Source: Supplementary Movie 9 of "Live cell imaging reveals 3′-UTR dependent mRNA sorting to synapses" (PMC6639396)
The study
The authors film reporter mRNAs in living cultured rat hippocampal neurons and test what the 3′-UTR of Rgs4 mRNA, neuronal activity and the RNA-binding protein Staufen2 do in dendritic mRNA transport.

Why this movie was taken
It is a two-colour example used to look at RNA granules and synapses together. It shows a dendrite of a 15-days-in-vitro neuron cotransfected with three plasmids; no drug treatment is mentioned. Green: tdMCP-GFP bound to MS2 stem-loops in a LacZ reporter mRNA carrying the Rgs4 3′-UTR, so green spots are reporter mRNA granules. Magenta: PSD-95-tagRFPt, a marker of excitatory postsynaptic sites. The green arrowhead marks one mRNA granule, the magenta arrowhead one PSD-95 cluster. Single panel, spinning disk microscope, 36 °C. The printed clock runs from 0 to 28.992 s over 143 frames (about 0.2 s apart), with about 80 ms between the two channels. Playback 2x real time. Scale bar 10 µm. Which end of the dendrite faces the cell body is not stated for this movie.

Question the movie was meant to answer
How, if at all, does the marked mRNA granule move over time, and where is it relative to PSD-95 clusters?

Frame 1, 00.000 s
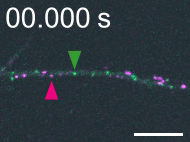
This dendrite carries mRNA out from the cell body so that protein can be made locally, near the excitatory synapses that line it. In neurons generally, RNA-binding proteins such as Staufen2 recognise elements in the 3′-UTR and package transcripts into granules. Kinesin and dynein haul these granules both ways along dendritic microtubules, which have mixed polarity, and runs alternate with pauses or confined jitter. Here tdMCP-GFP reports the LacZ–Rgs4 3′-UTR mRNA, and PSD-95-tagRFPt marks the postsynaptic scaffolds, which should stay nearly fixed over 29 s and so serve as landmarks. The movie asks whether a granule travels, and whether it passes, stops at or settles beside a synapse.

At the start, the dendrite holds several separate mRNA granules within its thin shaft, over a weak diffuse signal that is probably unbound tdMCP-GFP or dim RNA. PSD-95 clusters are spaced unevenly, many at the shaft's edges, as expected for synapses on spines or on the shaft surface. The marked granule is compact and lies in the shaft, about 4–5 µm from the marked PSD-95 cluster, with fainter PSD-95 signal in between. It therefore does not start at that synapse. A single frame cannot say whether it is docked, paused or already moving.

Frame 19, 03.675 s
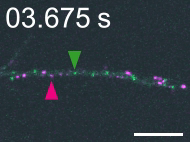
The marked mRNA granule is held in place rather than transported. It stays in the shaft within about 0.1–0.2 µm of its starting point, still 4–5 µm from the marked PSD-95 cluster, which is also fixed. A motor-driven run at around 1 µm/s, the average for β-actin mRNA runs in cultured hippocampal dendrites (PMC10946522), would have carried it several micrometres in these 3.7 s. A small, freely diffusing mRNP would probably also have wandered further, so tethering or crowding is likely. Candidates are a stalled motor complex, actin or another anchor in the shaft; the frames cannot separate these, and a pause between runs remains possible.

Most other granules behave the same. The exception lies beyond the bright PSD-95 group at the far end: a granule moves about 0.6 µm outward, toward the last PSD-95 cluster, by about 3.3 s and then turns back. Such a reversal could come from opposing motors or a loose tether. Pausing is therefore common along this stretch but not universal. The marked granule is resting away from any bright PSD-95 cluster, so stopping here does not require a strongly labelled synapse beside it.

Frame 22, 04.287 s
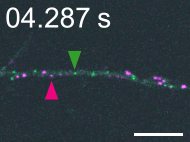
The marked mRNA granule is still held in the shaft: over these 0.6 s it stays within about 0.1 µm of its position, and its 4–5 µm separation from the fixed, marked PSD-95 cluster does not change. A run at about 1 µm/s would have carried it roughly 0.6 µm, so no sustained motor-driven run began here. This extends the pause beyond 4 s and fits tethering or a stalled motor complex, without telling them apart.

Near the far end of the visible dendrite, the granule that had gone outward and turned back moves another 0.3 µm inward within the first 0.2 s, then stays there, about where it began the movie. It now overlaps faint PSD-95 signal. An excursion of about 0.6 µm that returns to its origin suits an elastic tether or a brief tug between opposing motors better than directed transport, and overlap at this resolution does not show that the RNA is bound to a synapse.

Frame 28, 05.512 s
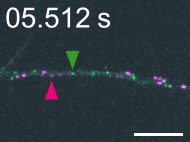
The marked mRNA granule loosens from its hold and makes its first directed shift, about 0.5 µm along the shaft toward the marked PSD-95 cluster. Most of this happens between about 4.5 and 5.1 s, at roughly 0.7 µm/s, and the granule then barely moves for the last 0.4 s. The PSD-95 cluster stays put while the gap narrows from about 4.8 to 4.3 µm, so the granule moved within the dendrite and the dendrite did not drift.

The speed and single direction would suit a brief pull by a microtubule motor, with dynein or kinesin both possible because dendritic microtubules have mixed polarity. A diffusive step on a slack tether could cover the same distance, so this is not yet a clear run. It does show that the earlier hold was not rigid. At the far end, two other granules close on each other by 0.2–0.4 µm each, one inward and one outward. Opposite moves in the same few seconds argue against flow or drift; each particle seems to be freed or pulled on its own.

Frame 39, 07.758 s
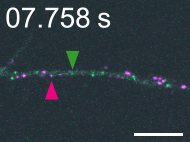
The marked mRNA granule is held again. After its short step it makes no further headway along the shaft, staying within about 0.1–0.2 µm and roughly 4.2 µm from the fixed, marked PSD-95 cluster. That fits a brief pull or slack-tether step ending in a new hold, rather than the start of a long run. From about 5.7 s, soon after that step, the granule looks fainter. Other granules stay bright, so general bleaching is unlikely; the step may have carried it slightly out of focus, though loosening of the RNA cluster is possible.

A neighbouring granule, between the marked one and the brightest PSD-95 clusters, is more mobile. It moves about 1 µm toward the marked granule, roughly 0.6 µm of it by 6.3 s, then creeps more slowly. This slowing displacement could be a short motor pull or biased diffusion. At the far end, the two granules that were closing on each other now overlap, one having moved a further 0.5 µm inward. They cannot be resolved from here, so whether they bind or merely lie side by side is open. Granules thus move independently within a stationary dendrite.

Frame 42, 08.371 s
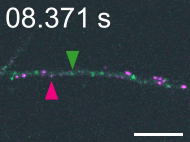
The marked mRNA granule remains held in the shaft. Over these 0.6 s it shifts by no more than about 0.1 µm and stays roughly 4.2–4.3 µm from the fixed, marked PSD-95 cluster. The hold that followed its short step has now lasted about 3 s, far longer than the step itself, so that step looks like a brief move between two resting sites rather than the start of transport. The granule is still faint but visible at the same place, so it has not left; slight defocus remains the simpler reading, and RNA loss cannot be excluded.

The neighbouring granule is still creeping toward it, by 0.1–0.2 µm, so its displacement has slowed but not clearly ended. Where the thin side branch joins the dendrite, reporter signal gathers into a compact spot by about 8.2 s, and its peak shifts some 0.3–0.6 µm toward the branch. A granule is probably moving there, but over so few frames focus change or flicker could look the same, so entry into the branch is not established.

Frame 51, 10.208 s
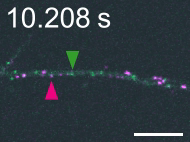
A reporter mRNA granule now moves into the thin side branch, which supports the entry left open in the last note. From the branch point it advances about 1.3 µm in 1.8 s. Roughly 0.9 µm of this is covered by 9.4 s, and it then slows, ending about 0.7 µm short of a weak PSD-95 spot in the branch. The average speed of about 0.7 µm/s and the steady direction suit a short motor-driven run on branch microtubules, though diffusion confined to such a narrow process is not ruled out. Such entry is one way RNA could be shared between branches.

The marked granule, by contrast, stays held within about 0.1–0.2 µm, still 4.2 µm from the marked PSD-95 cluster, so its hold now approaches 5 s. It becomes compact and brighter again at times, which favours focus change or flicker over RNA loss for its earlier fading. Faint PSD-95 signal lies within about 1 µm, too far to show synaptic docking.

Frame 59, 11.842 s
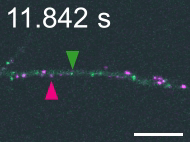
The marked mRNA granule stays held in the shaft. Over these 1.6 s it shifts by no more than about 0.1–0.2 µm and remains about 4.2 µm from the fixed, marked PSD-95 cluster, so the hold after its short step now exceeds 6 s. It sharpens again into a compact spot at the same place. This further supports focus change or flicker, rather than RNA loss, for its earlier fading, and suggests an anchored particle that keeps its RNA together.

In the side branch, the granule that had just entered has stopped. It stays about 0.7–0.8 µm short of the weak PSD-95 spot and neither advances nor slips back. Free diffusion would probably have moved it noticeably, so its motor may have stalled or detached and left it on a local anchor. A visible synaptic cluster is therefore not needed right at the stopping point. The other granules mostly jitter or flicker, without a sustained run.

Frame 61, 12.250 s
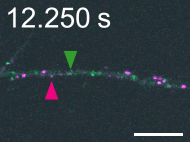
The marked mRNA granule appears to loosen from its hold of more than 6 s. It stays in place until about 12.05 s, growing dimmer and broader. Over the next 0.2 s its centre shifts about 0.3–0.4 µm toward the fixed, marked PSD-95 cluster, narrowing the gap from about 4.2 to 3.8 µm. Its signal is now drawn out along the shaft, with the leading edge beside faint PSD-95 signal.

Elongation along the dendrite would suit a particle moving during the exposure, perhaps as a motor engages, or a flexible RNA–protein complex being pulled. The direction matches its earlier step, but one frame-to-frame shift of a dim, uneven spot could also be a slack-tether jump or flicker. The next frames must show whether it continues.

The granule in the side branch stays parked and the other granules only jitter, so any release is local to this particle rather than a dendrite-wide change.

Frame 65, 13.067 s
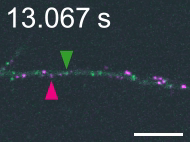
The marked mRNA granule has broken its hold and keeps moving toward the marked PSD-95 cluster, which supports release over flicker. It advances about 0.7–0.8 µm in 0.8 s, narrowing the gap from about 3.8 to 3.0–3.1 µm while the PSD-95 cluster stays fixed. Since about 12.05 s it has covered roughly 1.1 µm without visible reversal, its longest directed move so far.

Repeated steps in one direction fit a microtubule motor better than a slack tether, though biased diffusion is not excluded. More than half of the new distance comes in the first 0.4 s. The granule then slows as it draws level with a weak PSD-95 spot at the shaft's edge, about 3.2 µm from the marked cluster. Load, crowding or motor detachment could slow it, and a local interaction near that spot is possible, but one coincidence cannot show it. The granule re-forms as a compact spot by 12.66 s, so its earlier elongation was probably motion or focus, not the complex breaking up.

Another weak PSD-95 spot lies about 1.2 µm ahead. The side-branch granule stays parked, so the release is not shared by the whole dendrite.

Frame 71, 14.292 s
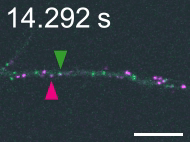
The marked mRNA granule is now in a sustained run, which makes active transport the likelier reading. It advances about 1.2 µm in 1.2 s without visible reversal, narrowing the gap to the fixed, marked PSD-95 cluster from about 3.1 to 1.8 µm. It gains only 0.1–0.2 µm in the first 0.4 s, leaving the first weak PSD-95 spot slowly, then moves at roughly 1.3 µm/s. Since about 12.05 s it has travelled some 2.3 µm, so the earlier slowing was not a stop. Speed and direction fit microtubule motors, though they do not distinguish kinesin from dynein.

The granule dims and spreads mid-run, then is compact again as it reaches the next weak PSD-95 spot and overlaps it. This frame alone cannot show whether it docks there or is passing.

Other granules move too. The farther of two neighbouring granules, toward the brightest PSD-95 clusters, steps 0.6–0.8 µm the opposite way, mostly around 13.5–13.7 s, then holds. At the far end, one of the two overlapping granules separates from its partner and starts outward toward the last bright PSD-95 cluster. In the side branch, the parked granule slips back about 0.4 µm toward the branch point in the last frame. These different directions argue against dendrite drift or bulk flow.

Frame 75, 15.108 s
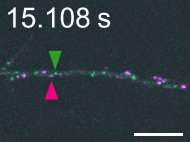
The marked mRNA granule continues its run and passes the weak PSD-95 spot it had just reached, so that overlap was a crossing rather than docking. The granule separates from the spot by about 14.5 s and ends roughly 1 µm beyond it. It covers about 0.9 µm in 0.8 s, and the gap to the fixed, marked PSD-95 cluster halves to about 0.8–0.9 µm. Its run since about 12.05 s now exceeds 3 µm without visible reversal, which strengthens the case for motor-driven transport over diffusion.

The granule is drawn out along the shaft while moving, then is compact again as it gains only 0.15–0.2 µm in the last 0.2 s. That slowing could be a pause beginning near the synapse or ordinary variation in a run. It has not yet reached the cluster, so capture there is not shown.

A second granule is now also travelling, in the opposite direction. At the far end it advances about 0.6 µm toward the last bright PSD-95 cluster, ending some 1.7 µm from it. Mixed microtubule polarity or a different motor could account for opposite runs in one dendrite. The side-branch granule returns to its parking site by 14.7 s, so its backward slip was a brief excursion on a loose anchor.

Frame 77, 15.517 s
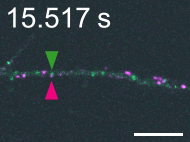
The marked mRNA granule completes its approach and draws level with the marked PSD-95 cluster. It advances about 0.7–0.8 µm in 0.4 s, in two similar steps at roughly 1.8 µm/s, so the slowing at the end of the last interval was variation within the run and not the start of a pause. The fast, unreversed travel since about 12.05 s, now close to 4 µm, is hard to explain by diffusion and further favours a microtubule motor, with kinesin and dynein still not distinguished.

The granule now overlaps the edge of the PSD-95 signal. Its centre lies within about 0.1 µm of the fixed cluster along the shaft but some 0.4 µm to the side, which would fit RNA in the shaft beside a synapse at its edge. It was still moving in the last step, so this is arrival next to the synapse and not yet capture; it crossed the weaker PSD-95 spot without stopping. The side-branch granule stays parked.

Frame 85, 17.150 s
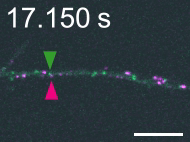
The marked mRNA granule overshoots the marked PSD-95 cluster slightly and its run ends just beyond it. By about 16.1 s it lies roughly 0.5 µm past the fixed cluster, then stays there for about 1 s, slipping back by perhaps 0.1–0.2 µm and dimming at the end. It rests in the shaft between this cluster and a brighter one about 1 µm further on. The motors have probably detached or stalled, leaving the granule locally tethered. Its signal still touches the marked cluster's edge, so synapse-linked actin or scaffold could be holding it, but the earlier hold far from bright PSD-95 shows that pausing needs no synapse. This pause is too short to show capture.

The second travelling granule, at the far end, completes its own run. It covers about 1.2 µm more and reaches the near edge of the last bright PSD-95 cluster at about 16.9 s. Altogether it has travelled over 2 µm in about 3 s, mostly one way, at roughly 0.75 µm/s, so arrival beside a synapse is not peculiar to the marked granule.

The side-branch granule leaves its parking site and moves back to the branch point, about 1.6 µm within 0.6 s. It dims and smears on the way, as a fast particle would, and blends into the shaft signal by about 16.1 s. Its anchor was therefore temporary, and the speed suits a motor pulling it back.

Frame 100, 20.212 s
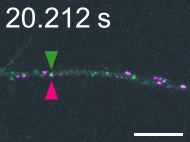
The marked mRNA granule settles back onto the marked PSD-95 cluster instead of resuming its run. It had stopped slightly beyond the cluster, but by about 17.6 s it slips back some 0.2–0.3 µm. It then stays compact and brighter to the end of the interval, jittering by only about 0.1–0.2 µm along the shaft, with its signal overlapping the fixed cluster. Its centre sits about 0.25 µm toward the shaft axis, slightly nearer the cluster than its travelling line.

A small return followed by more than 2.5 s of confinement suggests that the motors have disengaged or stalled and that the granule is now on a short local tether. Actin or scaffold proteins at the base of the synapse are plausible anchors, and this makes retention near the synapse likelier than at the last note. However, the earlier hold of more than 6 s away from bright PSD-95 was longer, and overlap at this resolution cannot show binding or entry into a spine.

The granule that reached the last bright PSD-95 cluster at the far end also stays there, on its near side. In mid-dendrite, the granule that had reversed earlier drifts about 0.5 µm further toward the bright clusters, mostly after 19 s. The side-branch granule has not reappeared at its former resting site.

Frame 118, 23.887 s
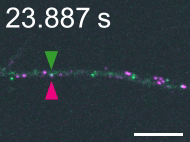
The marked mRNA granule remains held at the marked PSD-95 cluster. Over these 3.7 s it jitters by only about 0.1–0.2 µm, including a small excursion toward the neighbouring brighter cluster near 20.8 s that is reversed by 21.4 s, and its signal overlaps the fixed marked cluster throughout. Small movements that return to the same place fit a short, flexible tether rather than repeated motor pulls.

The hold has now lasted just over 6 s, close to the roughly 7 s pause away from bright PSD-95. Retention beside the synapse is therefore better supported, perhaps through local actin or scaffold-associated proteins, but its duration alone does not set it apart from a non-synaptic pause. The granule looks slightly dimmer and broader at the end, which could be focus change or flicker; no release is visible. The granule at the last PSD-95 cluster also stays.

Not every granule is held. The mid-dendrite granule continues toward the bright clusters by about 0.8–1 µm until 22.5 s, at roughly 0.4 µm/s, then slows beside a weak PSD-95 spot and becomes more diffuse. This is slower than the marked granule's run and could be biased diffusion or a motor under load. Near 22.2–22.5 s a granule touching the bright PSD-95 group shifts about 0.6 µm away from it, so contact with PSD-95 does not guarantee lasting retention.

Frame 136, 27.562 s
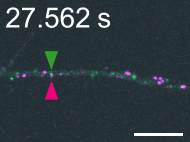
The marked mRNA granule stays held at the marked PSD-95 cluster, and no new run begins. Over these 3.7 s it only jitters by about 0.1–0.2 µm along the dendrite, and its signal overlaps the fixed cluster throughout. Its centre keeps an offset of about 0.25 µm toward the shaft axis, which would suit RNA in the shaft at the base of a synapse. The offset is close to the resolution limit, so the position is suggestive only.

The hold has now lasted about 10 s, longer than the roughly 7 s pause away from bright PSD-95. This strengthens the case for retention near the synapse, with its motors probably disengaged or stalled and a short tether, perhaps to local actin or scaffold proteins, keeping it there. Still, one granule's two pauses cannot show that the synapse causes the longer stop, or that the RNA is bound or translated there.

The granule that reached the last PSD-95 cluster also remains, now for more than 10 s. Other granules mainly flicker or shift by a few tenths of a micrometre without a clear sustained run.

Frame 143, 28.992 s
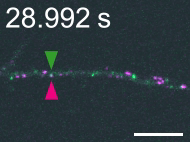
The marked mRNA granule ends the movie still held at the marked PSD-95 cluster, with no new run. Its centre remains about 0.2–0.25 µm toward the shaft axis while the two signals largely overlap. An offset kept since about 18 s is unlikely to be jitter, and fits RNA resting in the shaft beside the synapse better than RNA inside a spine head, though it is near the resolution limit.

Since slipping back at about 17.6 s, the granule has stayed for more than 11 s, against roughly 7 s at its earlier site away from bright PSD-95. Because the recording ends before any release, the true dwell is unknown. Altogether the granule paused, travelled some 4–5 µm in about 4 s, slightly overshot the cluster and settled back. This fits motor transport followed by local anchoring, probably through actin or scaffold proteins. It shows retention beside a synapse, but not what holds the RNA or whether it is translated there.

The granule at the last PSD-95 cluster is also still in place, about 12 s after arriving. The others flicker or jitter, one mid-dendrite granule brightening at the end without travelling.

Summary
Dendrites position mRNA for local protein synthesis. In other work, RNA-binding proteins package transcripts into granules, which motors move along microtubules between pauses. Here several Rgs4 3′-UTR reporter granules paused or jittered, but at least four travelled over 1 µm while PSD-95 clusters stayed fixed. The marked granule began about 4.7 µm from the marked cluster and held until about 4.5 s. It stepped about 0.5 µm toward the cluster by 5.1 s, then held for about 7 s. From about 12.05 s it ran toward the cluster, sometimes at 1–2 µm/s, slowed beside one weak PSD-95 spot at about 12.7–13.5 s, crossed another at about 14.3–14.5 s and drew level with the cluster at 15.5 s. It overshot by about 0.5 µm by 16.1 s, slipped back by about 17.6 s and stayed until the end. A second granule ran the opposite way from about 14 s, reached the last bright PSD-95 cluster at about 16.9 s and also stayed. A third entered the side branch, parked and came back; a fourth crept one way, then reversed. Directed, largely unreversed travel fits motor transport, followed probably by local tethering. Opposite, independent movements rule out drift of the whole dendrite.

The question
The movie answers this clearly for motion and partly for the synaptic relationship. The marked granule pauses, runs in one direction and stops. The frames at 0 and 7.758 s show it away from the marked PSD-95 cluster; 13.067 s shows it approaching, 17.150 s just beyond the cluster, and 28.992 s overlapping it, with its centre about 0.25 µm toward the shaft. It stays there for more than 11 s, with release never seen. This shows retention beside a postsynaptic site, but not binding, spine entry or translation. Two granules that stop at clusters, one after an earlier 7 s pause away from bright PSD-95, cannot show that synapses caused the stops: about a third of this dendrite lies within 0.25 µm of some PSD-95 spot, weak ones included. Nor need such a stay last. In the paper's companion example (Supplementary Movie 10), two granules meet at one cluster; one remains to the end, while the other lingers around it for about 14 s and then runs on.

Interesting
First, the marked granule passed two weak PSD-95 spots, slowing at the first, but stayed at a stronger cluster, and the second granule stopped at one of the brightest. Synapses may differ in their ability to retain RNA, but chance is equally plausible (low confidence). Dwell times at many clusters, compared with randomised positions and after local synaptic stimulation or silencing, would test this.

Second, the granule overshot and slipped back before settling. Opposing motors or recoil on an elastic tether could do this (moderate confidence in the motion, low in the cause). Faster single-particle tracking, with acute inhibition of dynein or kinesin or disruption of actin, could separate them.

Third, a granule entered the side branch at about 8.2–10.2 s, parked with one brief backward excursion, then returned to the branch point between 15.5 and 16.1 s. Branches may sample RNA reversibly (high confidence in entry, fairly high in return, although it blends into the shaft signal at the end). Photoactivated granules tracked through many branch points would show how often RNA is kept or sent back.

